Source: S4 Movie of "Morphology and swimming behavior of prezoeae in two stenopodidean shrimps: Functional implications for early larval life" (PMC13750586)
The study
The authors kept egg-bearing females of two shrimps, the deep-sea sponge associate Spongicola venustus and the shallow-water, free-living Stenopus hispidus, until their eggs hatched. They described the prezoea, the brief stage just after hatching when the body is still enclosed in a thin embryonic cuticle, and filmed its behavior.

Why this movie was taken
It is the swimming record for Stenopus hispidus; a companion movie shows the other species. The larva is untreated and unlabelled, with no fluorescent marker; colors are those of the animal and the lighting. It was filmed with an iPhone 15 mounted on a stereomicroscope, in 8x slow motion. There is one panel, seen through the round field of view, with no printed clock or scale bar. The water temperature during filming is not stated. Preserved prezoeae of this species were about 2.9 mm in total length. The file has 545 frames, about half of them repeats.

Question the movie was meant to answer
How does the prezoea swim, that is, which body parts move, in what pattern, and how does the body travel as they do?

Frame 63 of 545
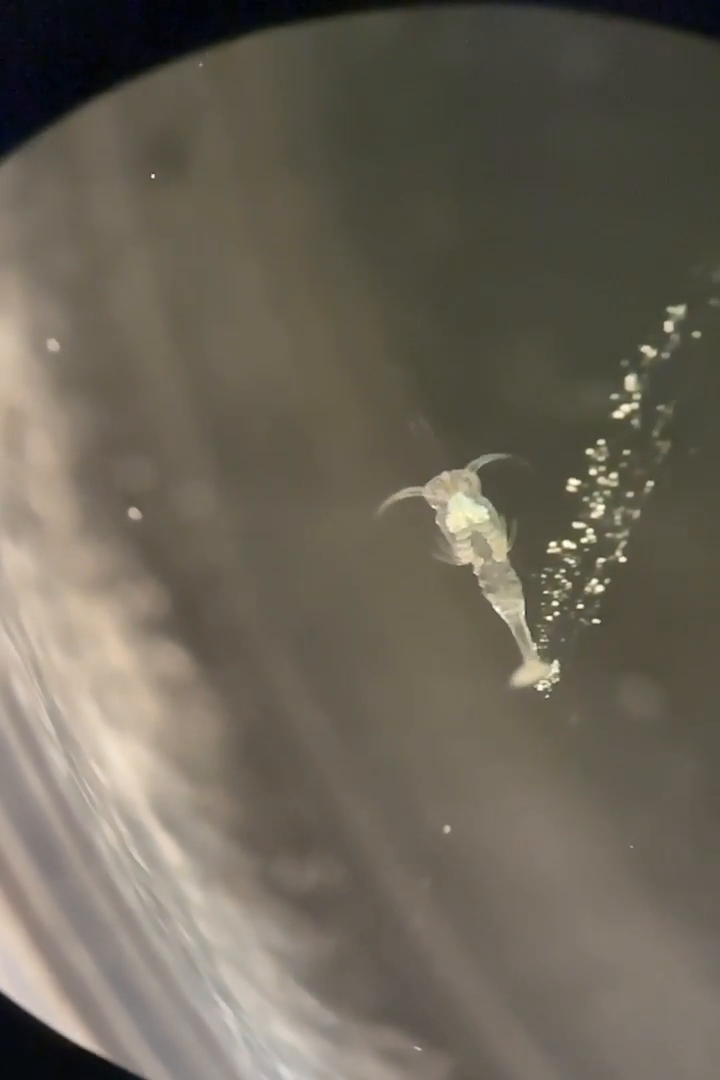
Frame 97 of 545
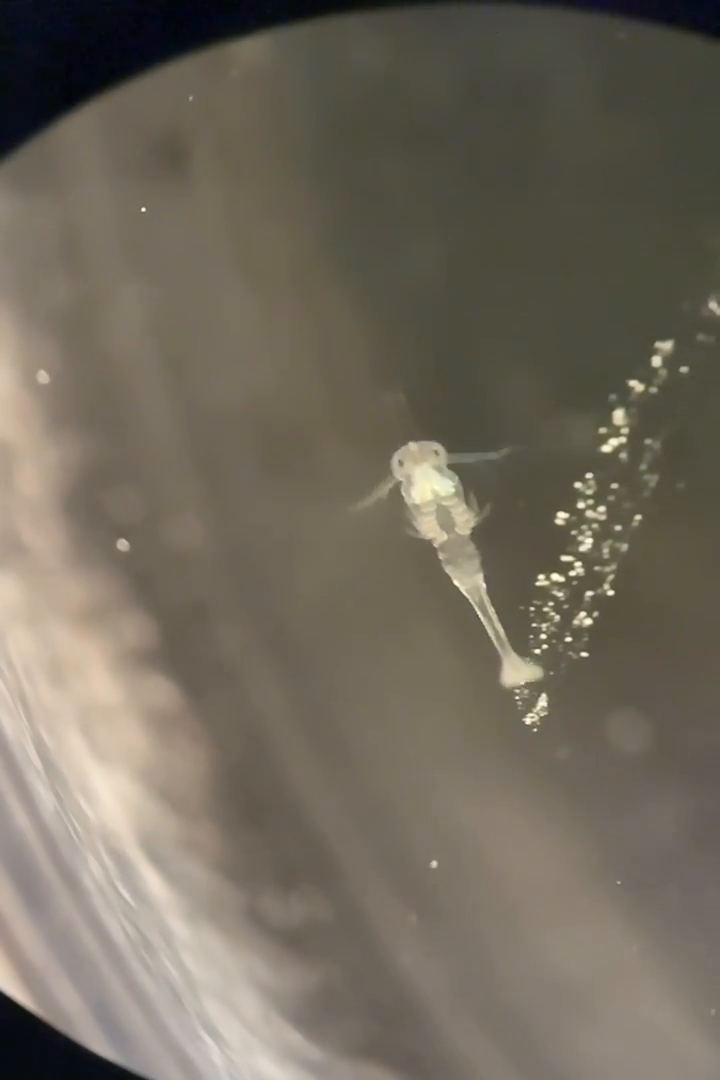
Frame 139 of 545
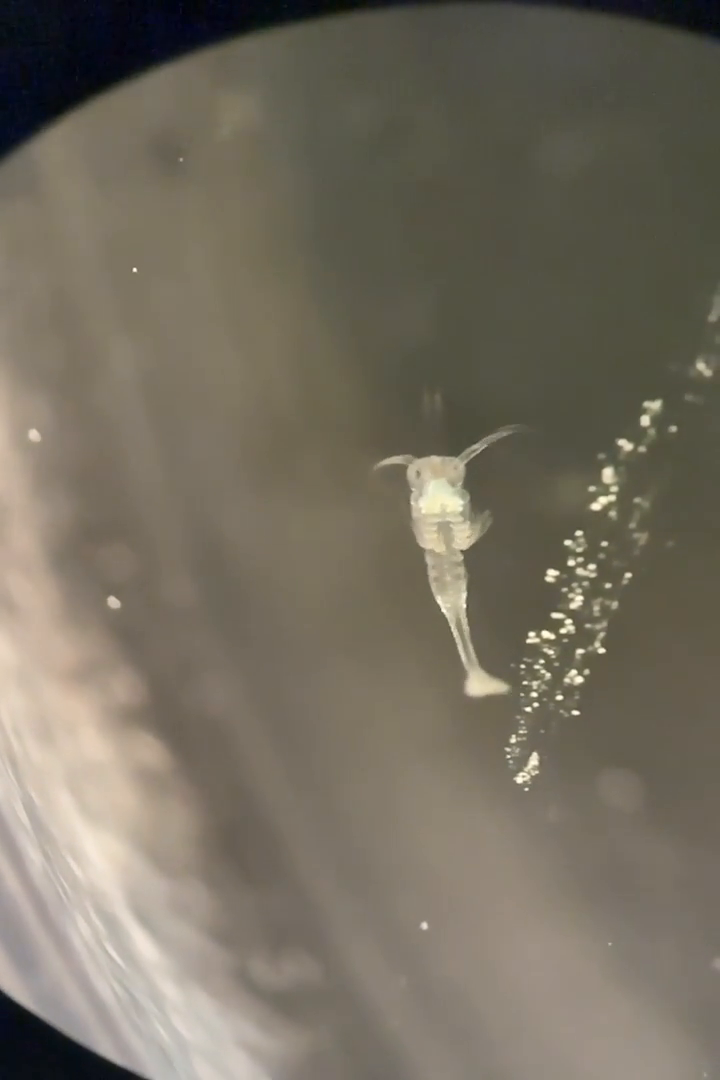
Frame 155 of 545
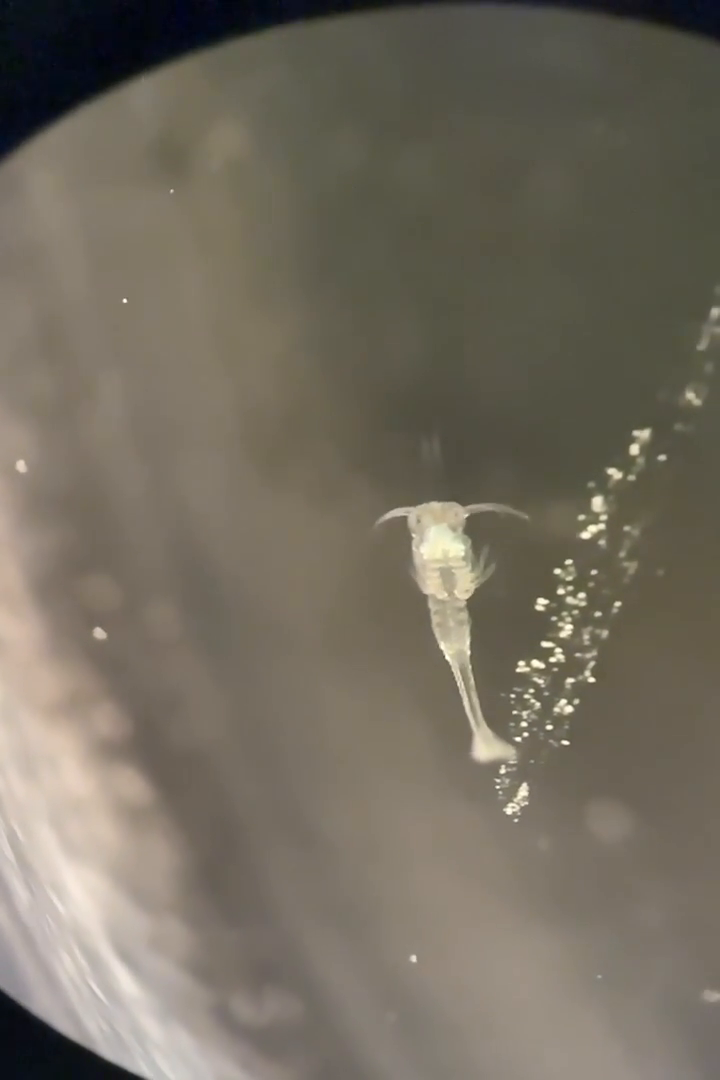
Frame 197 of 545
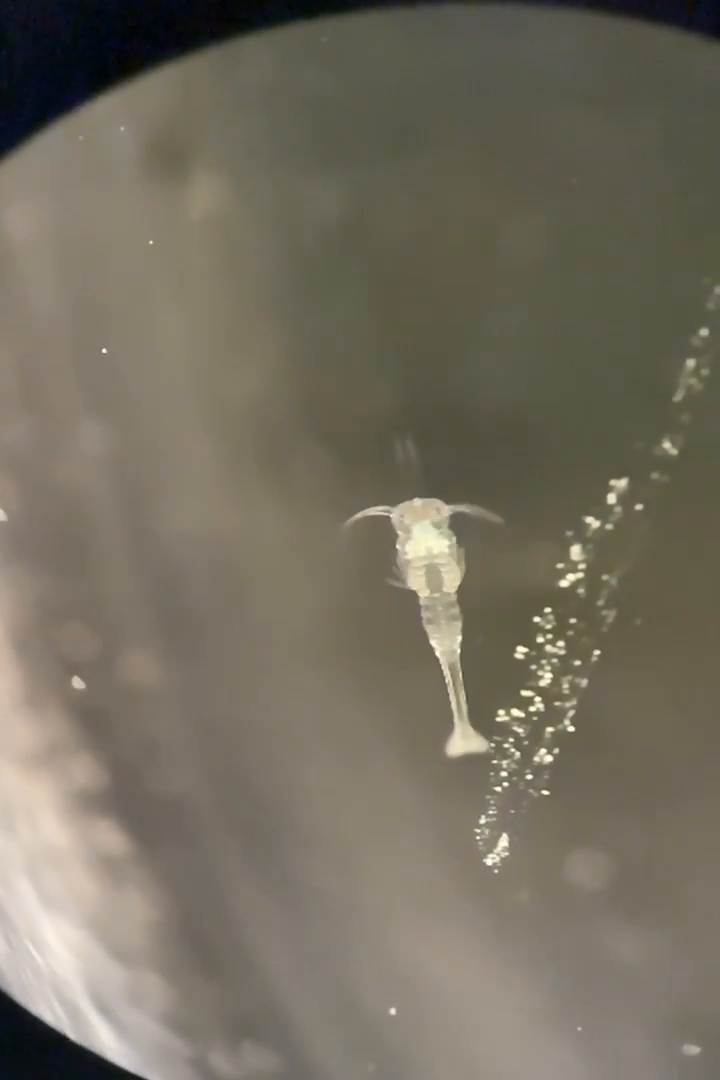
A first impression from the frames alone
One antenna is held while the other beats twice, and the larva turns toward the held side. Seen: the trail-side antenna stays forward and out (109, 125, 139) while the far one beats, and the head and thorax swing about 15 degrees toward the trail, the abdomen following. Inference: left and right antennal drives can be uncoupled and used for steering even in this brief cuticle-enclosed stage. Thrust from the far side would predict this direction of turn.

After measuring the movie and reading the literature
Two one-sided antenna strokes turn a hatchling shrimp
In one filmed episode, a just-hatched coral shrimp still in its embryonic skin held one swimming antenna still while the other made two lone strokes, and its head swung about 6 to 7 degrees toward the still side with each.

The claim kept is narrow: in one episode of one Stenopus hispidus prezoea, one antenna was held while its partner made two lone strokes, and 2 of 2 of those strokes came with a 6-7 degree yaw toward the held side. A rule linking stroke asymmetry to turning was not established, and the tests that would establish it (restraining an antenna, scoring other turns of this species, a second view for depth) could not be run.

The larva rows head-first with its second antennae, usually together, about every 14 file frames. In frames 103-147 the trail-side antenna stays near 77 degrees from the head axis, its only such hold in the 400 frames traced, while the other strokes fully at 113 and 127. Registered to four reference frames, the head is level, jumps at the first lone stroke, levels, jumps at the second, then is flat while both antennae rest. The pleon follows. The particle trail rotates about 1 degree net, so camera motion is not the main cause; before the hold it rotates about 5 degrees with the larva, so that earlier turn is doubtful.

Unopposed thrust is the likely cause of the two steps, by inference. Body roll may add to apparent yaw, since one eye appears at each lone stroke.

Beyond the episode the evidence is mixed. Over 26 strokes amplitude difference tracks yaw (r 0.68), and the two most right-dominated strokes yaw left. But without three strokes r is 0.39, p 0.07, and the yaw sign is right in only 13 of the remaining 23. A nearly right-only stroke at frame 25 did not turn the animal left; the swing at 53-54 is comparably large with no hold; an earlier windowed test was null.

In S3 the other species turns both ways without holding an antenna. Amplitude and turning were unrelated, and two windows went against the rule, though tracing was weak there. S2 was too coarsely sampled to score.

The article text reports no asymmetry; it credits pleonal flexions with changes in orientation, and Fig 6 draws the antennae symmetrically by construction. The figure image could not be shown, and the supplements were unreadable or unopened. One-sided and asymmetric strokes already turn copepod nauplii (PMC3480368). What remains new is the multi-beat hold in a decapod prezoea, with missed beats close to whole cycles and both sides resuming together. A shared rhythm with one output silenced is a lead, not a result.

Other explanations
(a) Pleon straightening or rudder action turns the larva. For: the pleon straightens just before (frames 63-94) and the paper credits pleonal flexion with changes in orientation. Against: head yaw is stepped, timed to the antenna, and the pleon follows. Sole cause about 10%; contributor about 30%.
(b) Body roll seen in projection. For: the left eye comes into view at each lone stroke. Against: heading does not spring back and four references agree. Whole explanation about 8%; contributor likely. Not testable with one view.
(c) Camera or flow rotation. Net trail rotation about 1 deg rejects it as the main cause of the two steps (about 3%), but it could explain much of the turn at 81-101.
(d) The idle antenna moves out of plane or is snagged. It is visible at full length and looks clear of the specks, but depth is unknown. About 10%.
(e) Incidental missed beats that turn the larva without a steering role: not excluded, about 50%. Both antennae also rest together at about frames 28-38, so the hold may be an ordinary rest posture taken by one side.

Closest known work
PMC3480368 (passages opened) is nearest: copepod nauplii turn by a backward stroke of the appendages on one side with countermovement of the other, or in Acartia by slightly asymmetric strokes. Same: one-sided cephalic-appendage strokes yaw a crustacean larva. Differs: copepods, three pairs of appendages, a single turn before a jump rather than one antenna held for several beats.
PMC8268059 (passages opened): model in which broken symmetry of two legs rotates a copepod; one leg cycling alone gives no net turn in its zero-inertia limit. Differs: theory, rigid legs.
PMC13750586 (source, opened in large part): same animal, symmetric account.
Not opened: PMC7671147 (barnacle nauplii).
Left as new: one multi-beat hold with two lone strokes in a decapod prezoea. Searches 19, 20, 29, 30, 31, 35 and 36 found no such report, within openly licensed titles and abstracts only.

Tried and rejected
Blob moments gave a heading contaminated by antenna bases, replaced by a midline fit and registration. The windowed amplitude test was null; the per-stroke test with registered heading came after that null, so its r of 0.68 is supportive, not confirmatory, and it rests largely on this episode. Its amplitude measure looks back 10 frames and can include part of the preceding recovery. At stroke 309 the right antenna's recovery swing had first moved heading the other way, so net turn there is small. S3 tracing of the left antenna is unreliable after about frame 720. Camera rotation was tested with the trail and rejected as the main cause of the two steps only.

